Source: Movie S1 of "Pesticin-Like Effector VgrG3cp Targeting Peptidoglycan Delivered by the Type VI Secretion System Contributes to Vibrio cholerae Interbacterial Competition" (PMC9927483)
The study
The authors examine VgrG3cp, a protein of the type VI secretion system of an environmental Vibrio cholerae strain, E1. Its C-terminal part has a predicted pesticin-like domain. They express this part in E. coli, with a TAT signal that sends it to the periplasm, and film single cells.

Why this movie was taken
It films E. coli BL21 carrying pBAD24-TAT-VgrG3cpC D867A, in which aspartate 867 is changed to alanine (it matches a pesticin residue, D207). Companion movies S2 and S3 film cells expressing the unmutated version. Cells lie on an LB agar pad with 0.2% L-arabinose, which induces expression, at 37°C. Grey is the transmitted-light image; green is DiBAC4(3), a voltage-dependent dye that enters depolarized cells and stains membranes. Single panel, 100x objective, one frame every 30 s for about 3 h; the printed clock runs from 0 to 02:59:30. Scale bar 5 µm.

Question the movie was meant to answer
How do growth, division, shape and dye staining of cells expressing the D867A version behave over 3 h?

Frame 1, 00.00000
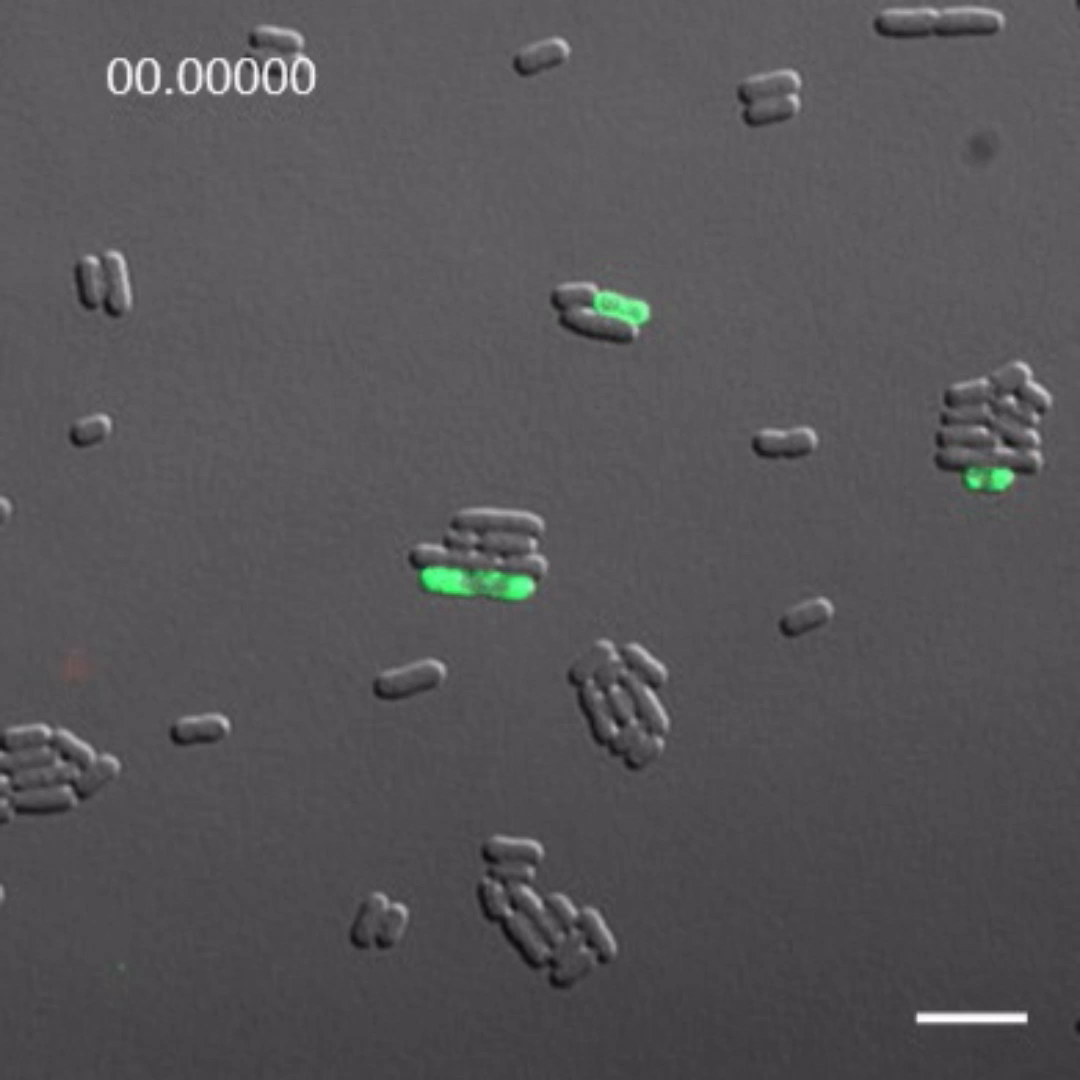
Each E. coli cell holds its rod shape because a peptidoglycan mesh in the periplasm, between inner and outer membranes, resists turgor. To grow, the cell must keep cutting and extending this mesh, and it builds new poles at a midcell septum. Its energized inner membrane, negative inside, largely keeps out the anionic dye DiBAC4(3); when that potential collapses, the dye enters and binds membranes and other hydrophobic sites.

Arabinose switches on the pBAD promoter, and the TAT signal should carry the folded VgrG3 C-terminal domain into the periplasm, where a pesticin-like enzyme could reach its likely target. Pesticin is a muramidase that cuts peptidoglycan glycan strands, and D207 is important for its activity. The film asks whether cells carrying the D867A change still grow and divide as polarized rods, or swell, lyse or take up dye.

At the start the population looks mostly healthy: smooth rods, commonly 2–3 µm long, lie singly, in pairs or in small clusters, and some are pinched at midcell, as expected for dividing cells. Nearly all exclude the dye. Three cells are already strongly stained, including one about 5 µm long, yet still rod-shaped beside unstained neighbours. They were probably depolarized or dead before filming, so they give little information about induction.

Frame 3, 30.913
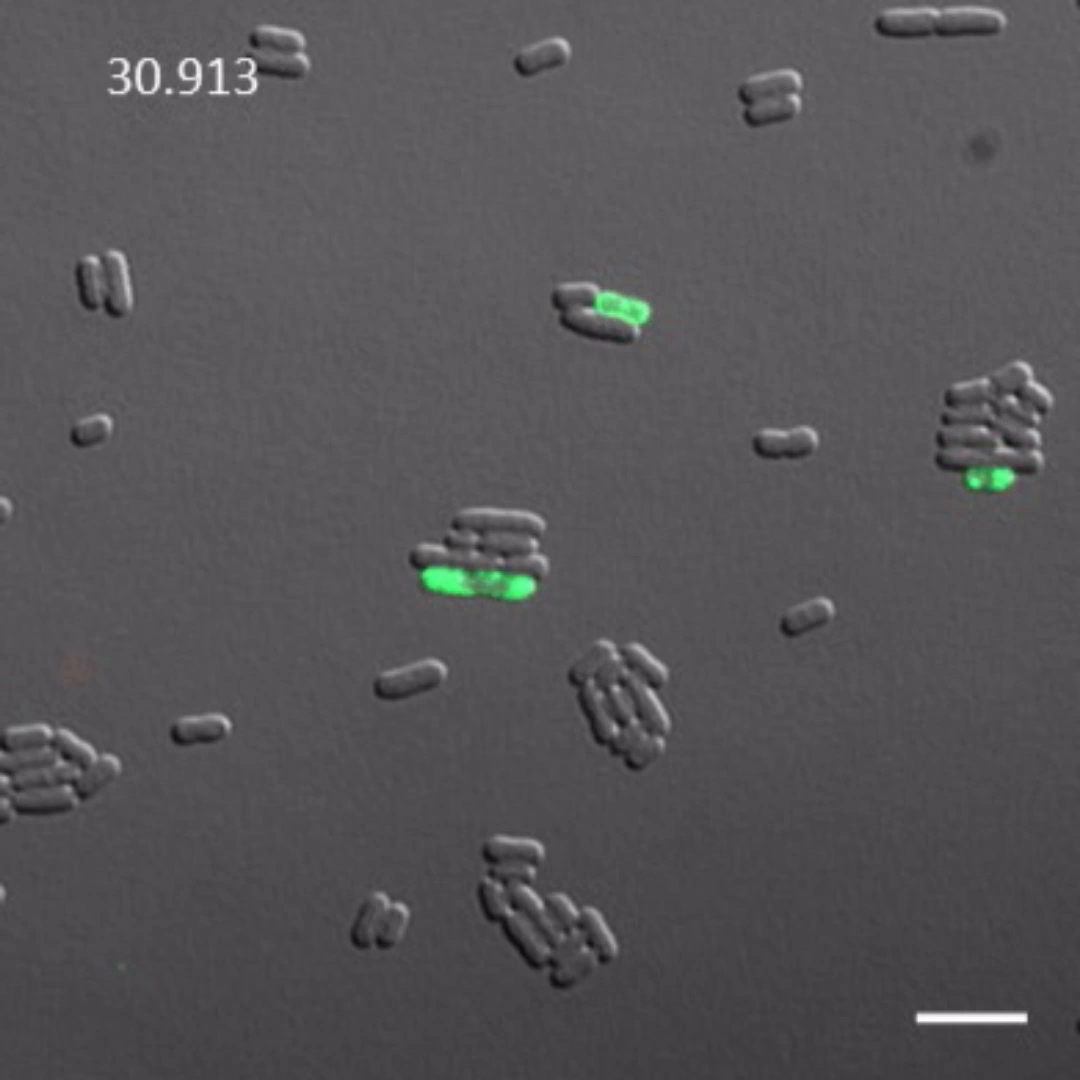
The cells do not visibly change over these 31 seconds, and that is expected. Even an E. coli cell doubling every 20–30 minutes would lengthen by only about 1–2% in this time, which is a few hundredths of a micrometre on a 2–3 µm rod and too little to see here. The constricted cells are still pinched to the same degree, so this interval cannot tell slow growth from normal growth.

No further cell has taken up DiBAC4(3), so the unstained cells are still holding their membrane potential. The same three cells stay stained with nearly the same internal pattern, which fits dye already bound inside cells that depolarized before filming. Little new VgrG3 domain could have been made and exported since the first frame, though how long the cells had already been on arabinose is not shown, so this is best read as a baseline and not as evidence that D867A is harmless.

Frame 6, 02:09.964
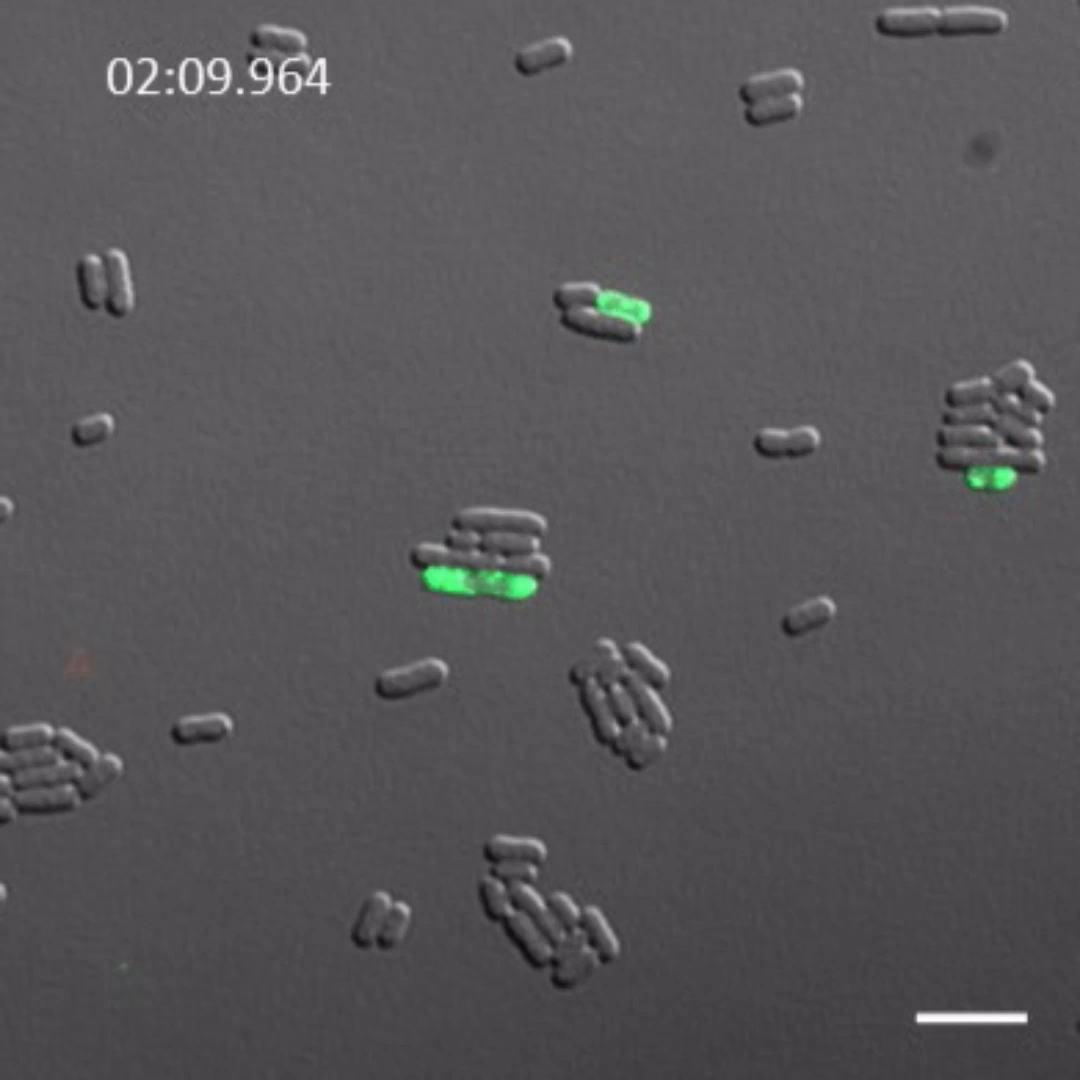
The unstained cells stay polarized rods over these 99 seconds: none newly takes up DiBAC4(3), and none bulges, rounds up or lyses. Their peptidoglycan is still holding against turgor, and the pinched cells have not visibly moved further toward separation.

No clear elongation shows either: isolated rods change by no more than about 1–2% since the start. A cell doubling every 20–30 minutes would add about 5–7% in that time, so growth is probably slow already, though this is close to the limit of measurement.

The same three cells remain stained, with similar internal patterns. The movie's brief dimming of their dye is a loss of focus, not repolarization. These minutes cannot show when D867A protein first reaches the periplasm. In the companion film of the unmutated version, cells are already rounded at its first frame, so exposure or leaky expression probably preceded filming there, and cells here may also have carried some protein from the start.

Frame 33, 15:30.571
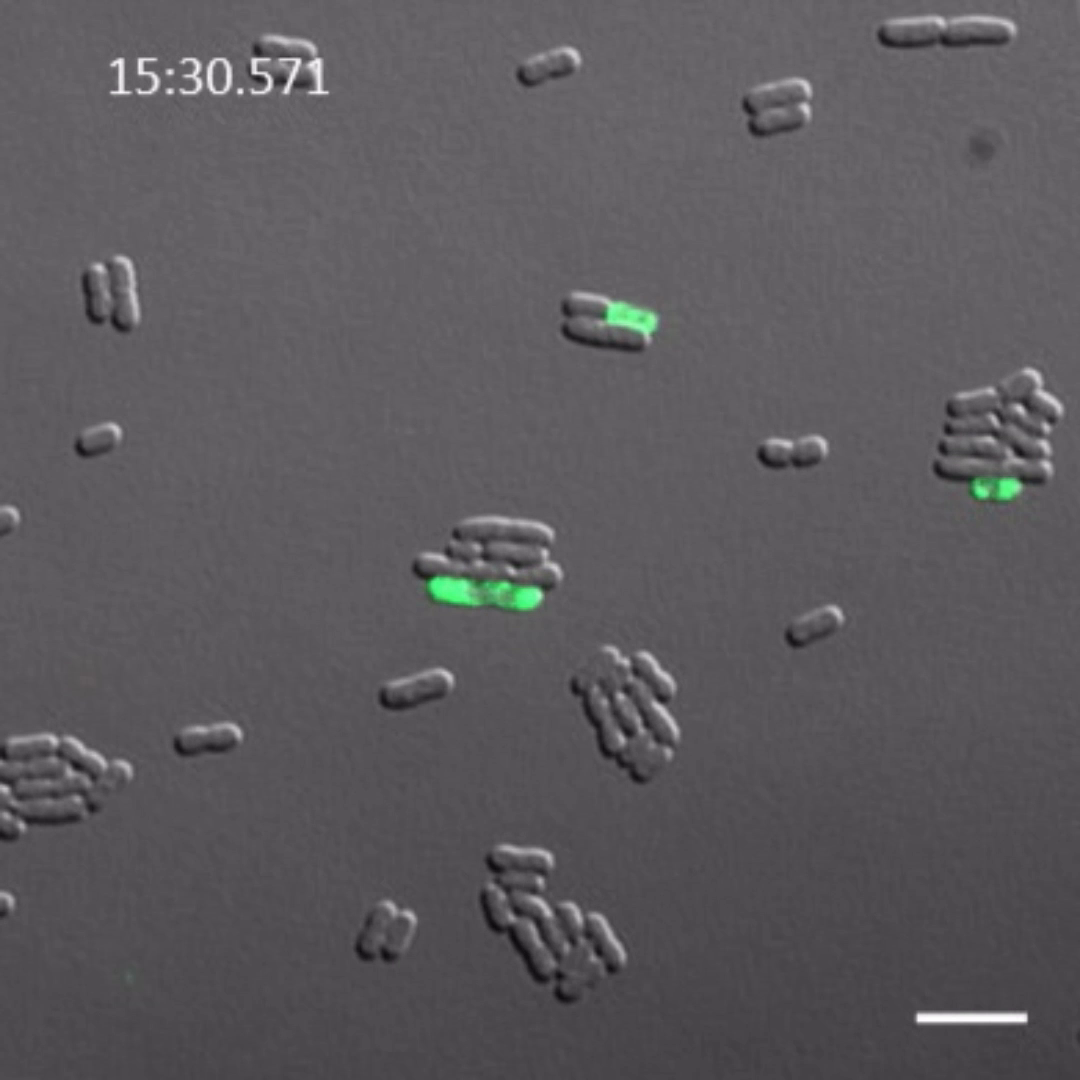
The polarized cells are now growing, but slowly. Most isolated rods have lengthened by roughly 5–12% over these 13 minutes, whereas a 20–30 minute doubling would add about 35–60%. This supports the earlier guess of an adjustment lag on the pad, although the cost of expression could also slow growth. The long stained cell has kept its length, as expected of a dead or de-energized cell that cannot extend its wall.

Division is moving too. The isolated cell that was already pinched now has a deeper waist, and several other rods show clearer midcell constrictions, so septal peptidoglycan is probably being built and remodelled there. Whether any daughters have separated is not clear.

No further cell takes up DiBAC4(3), and none rounds up or bulges. If some D867A protein has reached the periplasm by now, it has not visibly broken wall integrity or membrane potential, but its level is unknown and slow-growing cells may reveal wall damage late.

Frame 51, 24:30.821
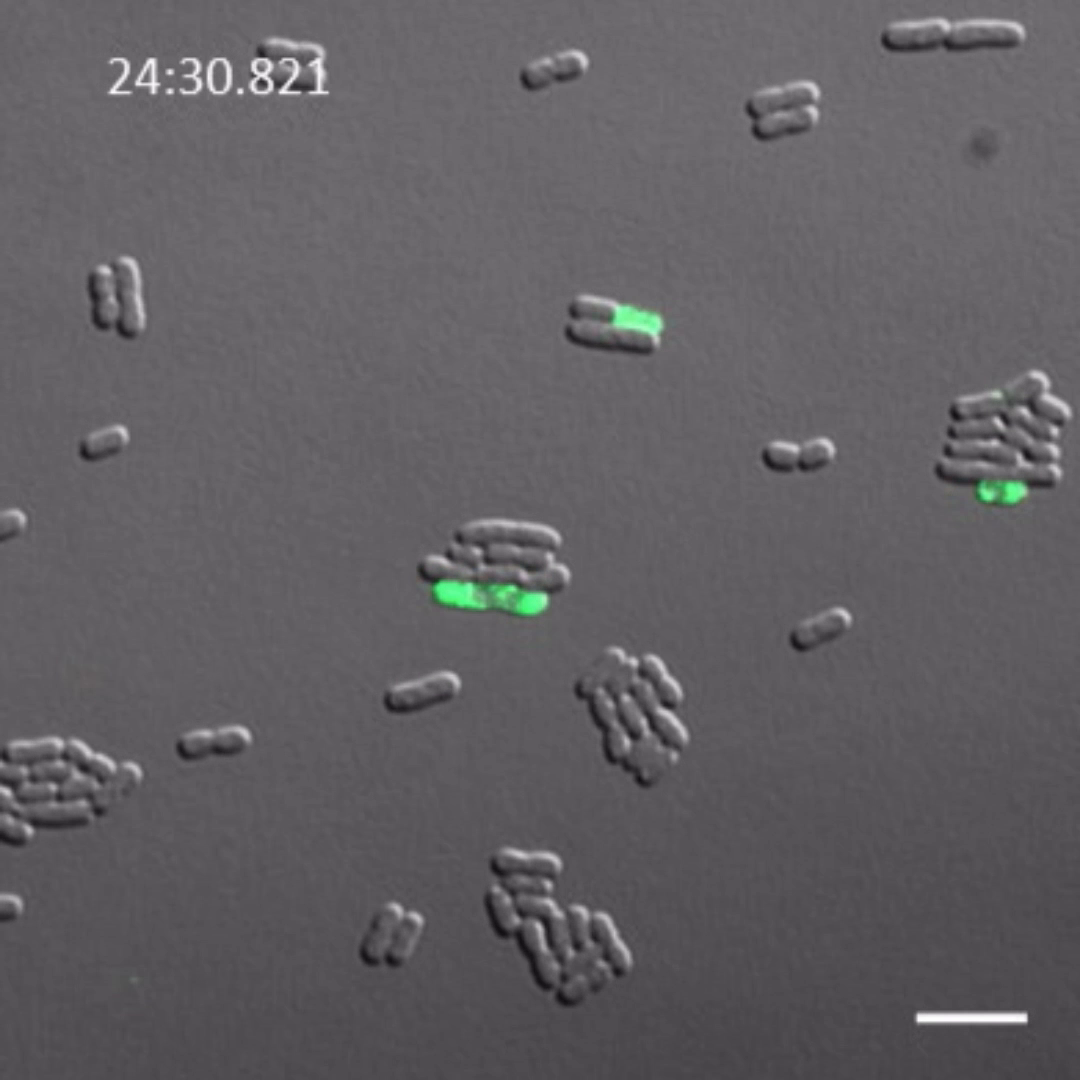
The polarized cells keep elongating and constricting, still slowly. Most isolated rods gained roughly 3–10% in these 9 minutes, against about 23–37% expected for a 20–30 minute doubling. The pace has not clearly risen since the last interval, so a simple adjustment lag is taking longer to end. Expression and TAT export costs, or residual activity of the D867A protein, could also be holding growth back.

Septation continues: the two-lobed isolated cell has a sharper cleft and its halves now meet at a slight angle, as expected when septal wall is split into new poles. Final separation cannot be confirmed.

The three stained cells do not lengthen, in contrast to their growing neighbours, which supports their being dead or de-energized. A tiny, faint DiBAC4(3) spot now appears between upper cells of the cluster with the short stained cell. It could be early dye entry at one pole or dye-binding membrane debris, and no whole cell there is stained. Elsewhere the rods neither take up dye nor bulge, so any D867A protein made so far has not caused obvious wall failure.

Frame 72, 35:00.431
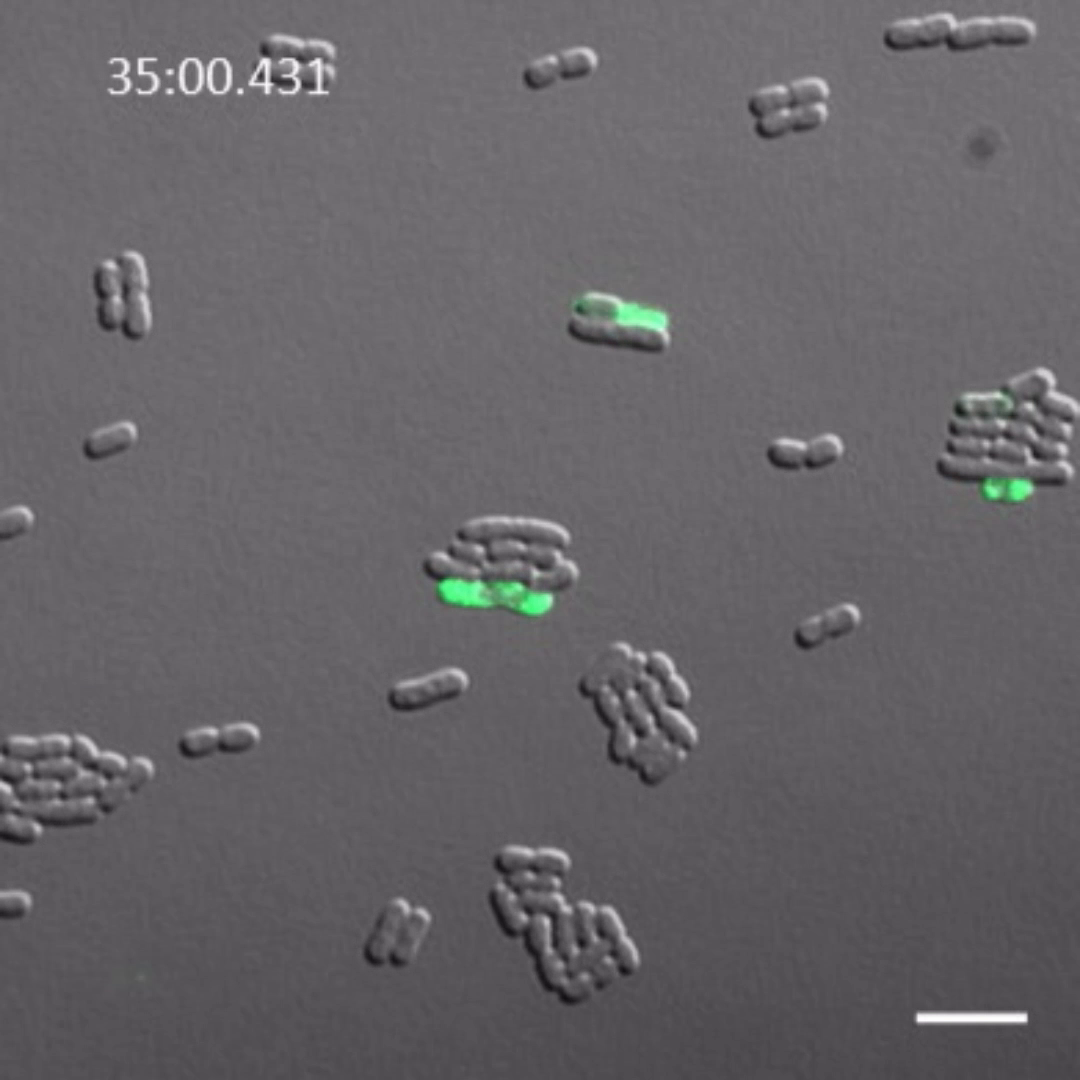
Two more cells now take up DiBAC4(3), while most of the population stays polarized and growing. The cell joined end to end with the short stained rod, perhaps its sister, stains abruptly: it excludes dye at 24:30 and is stained along its rim and body by 25:30, peaking near 27:00. So sudden an entry suggests a rapid loss of at least part of its membrane potential. By 35:00 its interior has dimmed to roughly half or less while its rim and outer pole stay brighter, so it may already be recovering, though dye spreading from the dead partner is possible. From about 32 minutes, a cell at the top of the right-hand cluster becomes faintly outlined and brightest at one end. The earlier spot lay at that end, which favours early dye entry over debris.

Neither cell bulges or bursts, so depolarization occurs without obvious wall failure. Two cells are too few to separate D867A toxicity from background death.

Elsewhere, most isolated rods lengthen by about 4–9% in 10.5 minutes, still slow against the 27–44% expected. Septation advances: paired rods and the end-to-end chain now show clear midcell waists, so slow elongation has not blocked division-site constriction.

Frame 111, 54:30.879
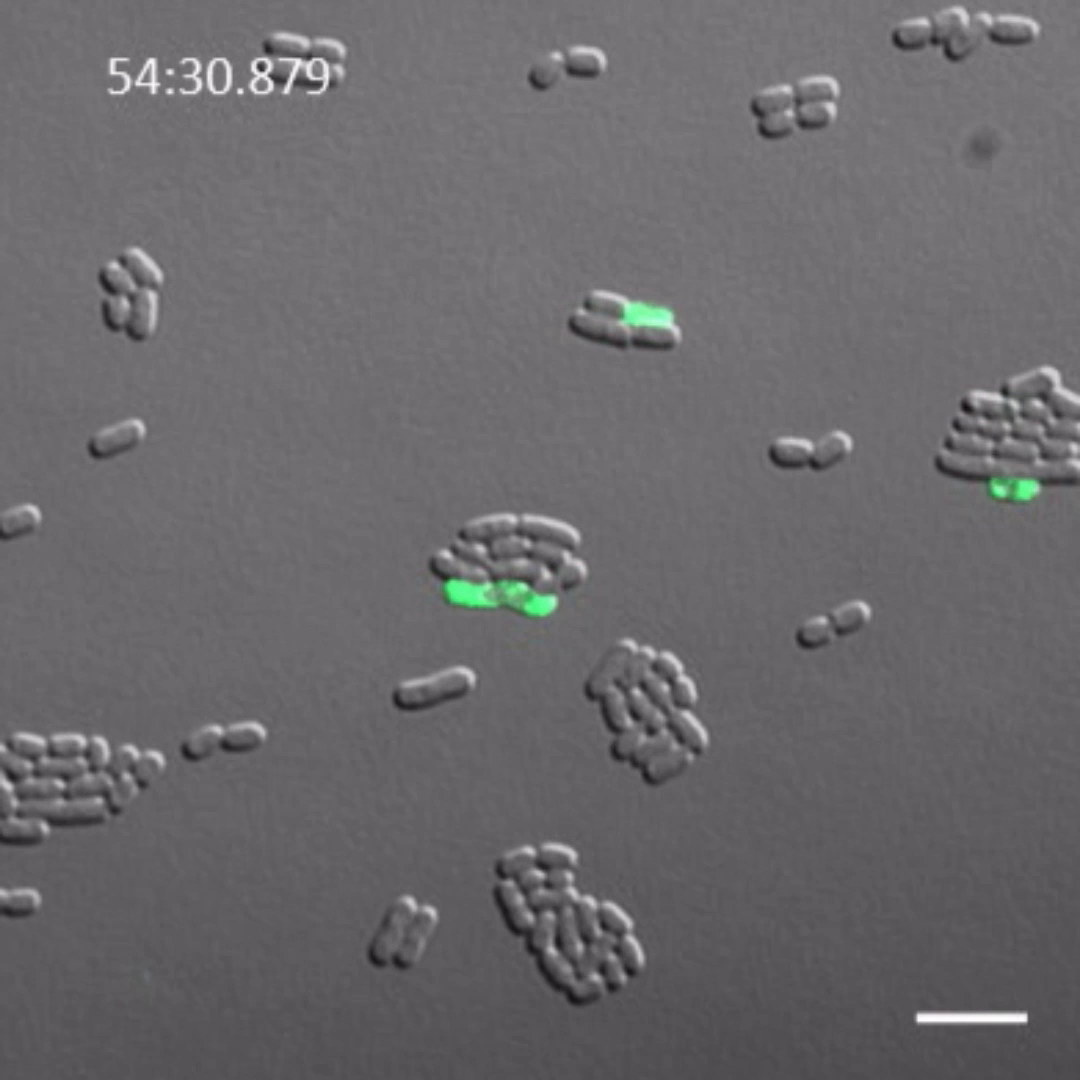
The two cells that took up DiBAC4(3) earlier have now lost most of it, so they have probably regained potential at least for now. In the cell joined to the short stained rod, the signal decays gradually and is close to background by about 50 minutes. The outline of the right-hand cluster cell is gone by the end, leaving only a trace at the end where dye first entered. Both stay intact rods, which fits regained potential and dye expulsion. Bleaching or leakage is less likely, because the short stained cell in the right-hand cluster keeps its signal and these two neither shrink nor lyse.

Division is finishing in many cells. Paired rods hinge at deep clefts, the end-to-end chain buckles, and the unstained rod beside the short stained one now shows a clear midcell cleft. Septal wall is therefore being built and split.

Elongation remains slow: isolated rods and pairs gain roughly 3–11% in 19.5 minutes, against about 57–97% expected. No cell rounds up or bursts, so any D867A protein present is not visibly breaking the wall, though it may contribute to slow growth.

